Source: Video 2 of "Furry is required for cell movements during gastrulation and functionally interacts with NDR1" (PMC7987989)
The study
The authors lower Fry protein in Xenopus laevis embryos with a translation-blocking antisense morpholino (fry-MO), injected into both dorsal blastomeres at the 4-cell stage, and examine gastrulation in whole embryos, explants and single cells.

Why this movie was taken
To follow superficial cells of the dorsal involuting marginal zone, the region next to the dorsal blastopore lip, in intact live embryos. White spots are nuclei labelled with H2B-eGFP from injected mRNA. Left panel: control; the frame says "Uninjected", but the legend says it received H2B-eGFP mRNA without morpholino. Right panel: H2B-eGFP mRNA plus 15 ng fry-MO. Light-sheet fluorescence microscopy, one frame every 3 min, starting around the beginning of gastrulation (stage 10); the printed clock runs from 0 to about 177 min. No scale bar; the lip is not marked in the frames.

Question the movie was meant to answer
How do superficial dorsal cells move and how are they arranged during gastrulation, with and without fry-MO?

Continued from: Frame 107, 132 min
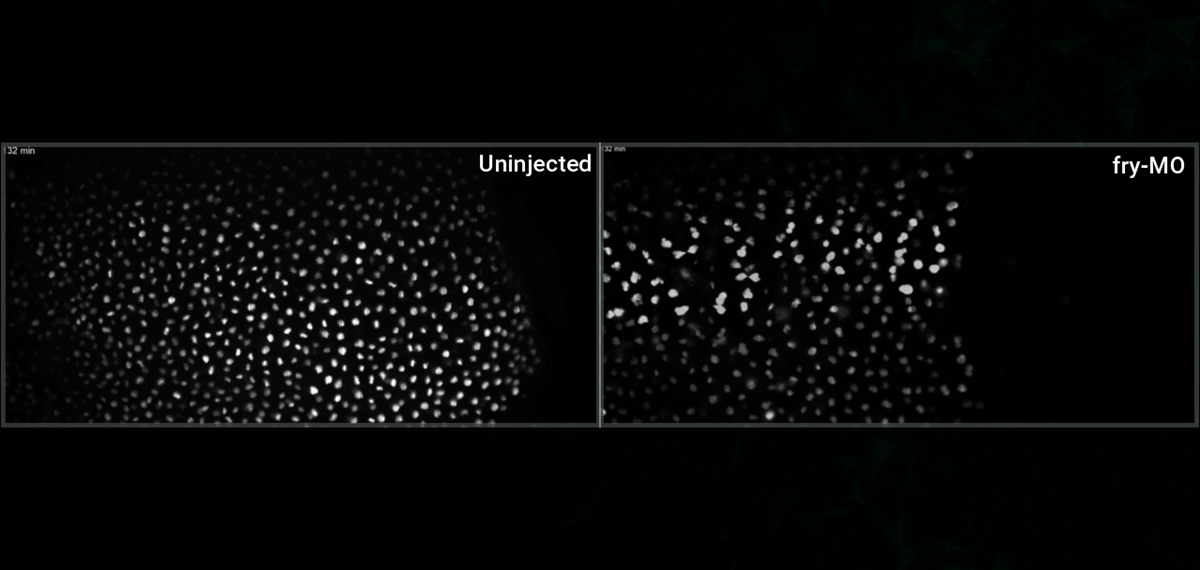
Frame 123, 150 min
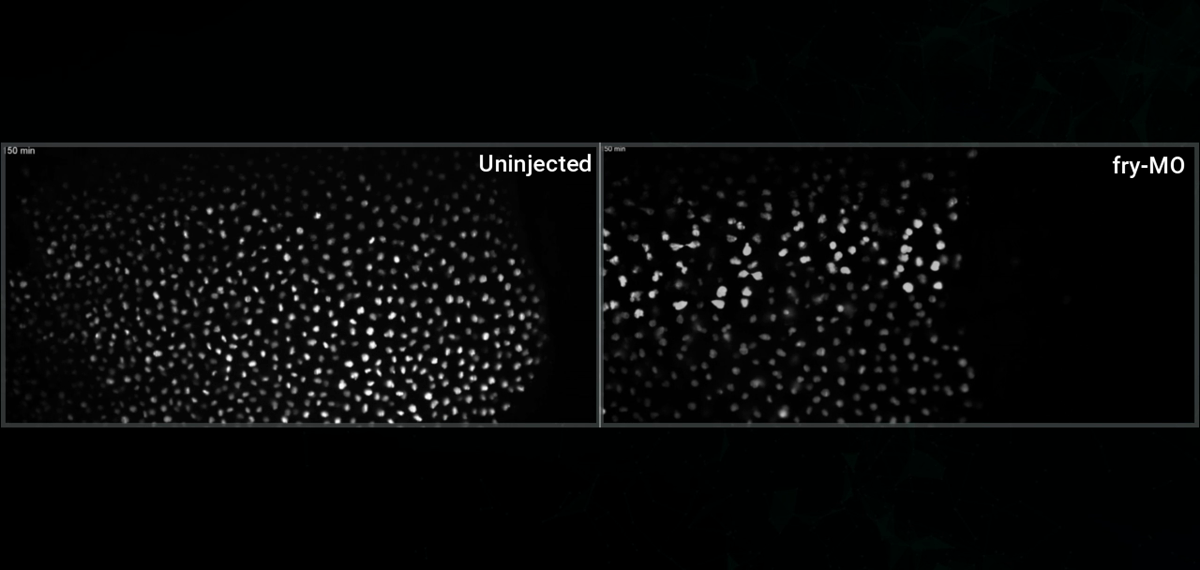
The control epithelium is still being carried toward the lip and keeps narrowing as it goes. Mid-sheet H2B-eGFP nuclei slip back slightly in the first 3 min while the front creeps on, then rebound with an unusually large step, and the sheet totals about two spacings, mostly keeping its neighbours. A dip followed at once by a catch-up fits a brief shift or flexing of the embryo better than a lapse in drive. Cells near the lip converge along the boundary by about 4% per 12 min and no longer shorten along their path, while tissue behind them lengthens. The edge gains about half the interior distance, more than before, so the lip is advancing over the vegetal territory while cells still go out of view at it.

One control metaphase plate splits within 3 min into daughters separating along the boundary, across the direction of travel, so divisions are not all aligned with the flow.

The fry-MO front is essentially stalled, with marginal nuclei shifting by less than a nuclear diameter, although cells behind it still creep forward by about a third of a spacing. Its front neither narrows nor lengthens as the control does. Failure to sustain movement and a long delay both remain possible, and surface nuclei cannot show whether deep cells, vegetal tissue or the epithelium itself is at fault.

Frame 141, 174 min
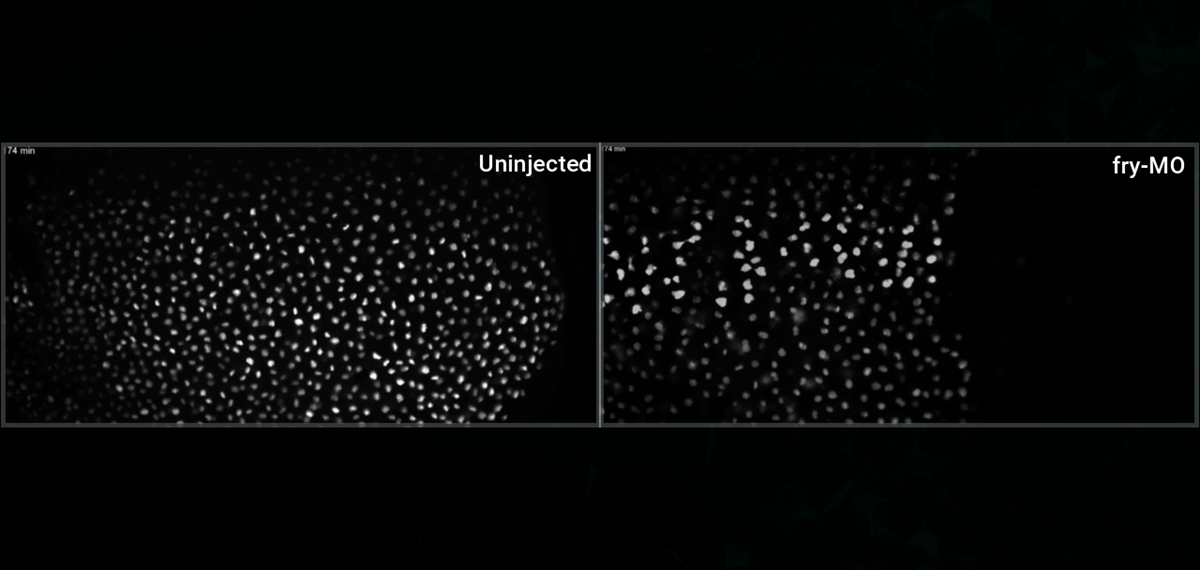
The control epithelium now lengthens right up to the lip as well as narrowing. Nuclei near the lip advance about two and a quarter spacings in these 24 min, those in mid-sheet fewer, and rear ones least, so the tissue stretches along its path by about 4 to 6% per 12 min while converging along the boundary by about 5%. Most neighbours are kept, so shape change or modest local rearrangement over a converging deep layer is likely. At about 165 min every part of the sheet loses a similar amount of speed in one step and the rear even slips backward, yet the front still outpaces the rear by as much as before. A shift of the whole embryo therefore explains much of that apparent slowdown. The earlier lead of upper cells has gone. The edge gains well over half the advance of the cells behind it, so the lip keeps moving vegetally.

Several large, round control nuclei become compact or bar-like, probably entering mitosis, while neighbours hold position.

The fry-MO margin does not advance and may draw back slightly. Its front widens a little and shortens along its path, the reverse of the control, while most bright groups persist. Absent or late convergence and extension fits this better than lost cohesion.

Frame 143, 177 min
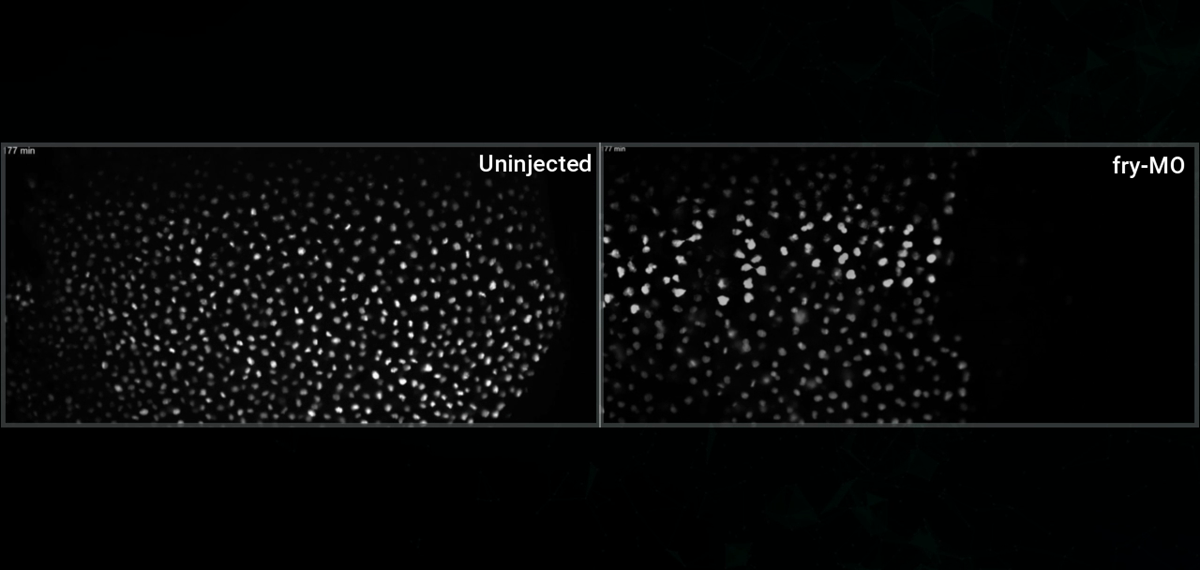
The control epithelium is still moving near the lip: leading H2B-eGFP nuclei gain about a quarter of a spacing in 3 min, close to their average rate over the previous interval, while mid-sheet cells gain far less and rear cells stay still or slip back. The sheet therefore keeps lengthening toward the lip, and the near standstill farther back is better explained by the recent whole-field shift added to a graded flow than by the drive ending. Neighbours stay in place, and the edge moves forward only slightly.

Proliferation continues. One thin control plate splits into two nuclei, separating across its length; elsewhere, one nucleus compacts into a bar, probably entering metaphase.

The fry-MO sheet remains stalled, its bright groups intact and faint vegetal nuclei still exposed beyond its margin. Across the movie its deficit is in sustained displacement and in the narrowing and lengthening seen in the control, without obvious loss of cohesion. Weak drive from deep or vegetal tissue remains a guess, because surface nuclei cannot show which cells need Fry.

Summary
The superficial dorsal marginal zone is an epithelium over deep mesoderm. In other Xenopus work, vegetal movements, bottle cell constriction and deep cell convergence and intercalation help carry it to the lip. Throughout the movie, control H2B-eGFP nuclei flow toward the vegetal territory as a sheet, mostly keeping neighbours and covering about 18 cell spacings. Until about 115 min the front of the sheet shortens along its path. From about 72 min faint vegetal nuclei turn back toward the sheet's sharpening edge, and by about 111 min several vanish there, while front-row nuclei are lost at it from the other side. This edge is probably the blastopore lip. From about 117 min the tissue near it narrows along the lip, and by 150 min also lengthens toward it. A backward slip near 132 min and a sudden slowing at 165 min are probably largely embryo shifts. Cells divide in both embryos. The fry-MO sheet moves the same way at roughly a quarter to two-fifths of control speed until about 114 min, then slows, and its margin is nearly stalled from about 132 min, with bright groups broadly intact.

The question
Largely answered for surface movement. Control superficial cells move together, densely and fairly evenly arranged, go out of view at a probable lip, and late on converge and extend. Fry-MO cells advance far less and stop early: compare the margins at 0, 36 and 84 min, then the stationary morphant margin between 132 and 177 min. The morphant's front narrows early but loses this by about 130 min and never lengthens, and its vegetal nuclei do not turn back and disappear. Its nuclei are sparser and unevenly bright, but were so at 0 min, so this is not a disorder acquired during filming. Neither sheet falls apart. Membranes, deep cells and cells inside the lip are not visible, so the movie cannot say which process fails. One embryo each, without scale or matched orientation, leaves staging and mounting as possible contributors.

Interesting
Control vegetal cells reverse and vanish at the lip between about 72 and 111 min; morphant ones do not. Fry may be needed for the lip or vegetal internalization as well as for carrying the sheet. Confidence is high for the reversal, low for the cause. Sagittal imaging of deep and vegetal cells, with rescue by morpholino-resistant fry mRNA, would test it.

Fry-MO nuclei look larger and about 1.4 times farther apart at 0 min, and the difference narrows only slightly. At equal magnification that would be roughly one division behind. Morphant cells clearly divide, so any lag probably arose before filming, but magnification could mislead. Calibrated volumes and division counts would test this.

The control front switches from shortening to narrowing and lengthening; the morphant front does not. Simple delay remains possible: in the study's companion whole-embryo movie, fry-MO blastopores keep shrinking well after the control's has almost closed. Longer light-sheet imaging, and layer-specific grafts with deep-cell tracking, could separate late from failed convergence and extension.

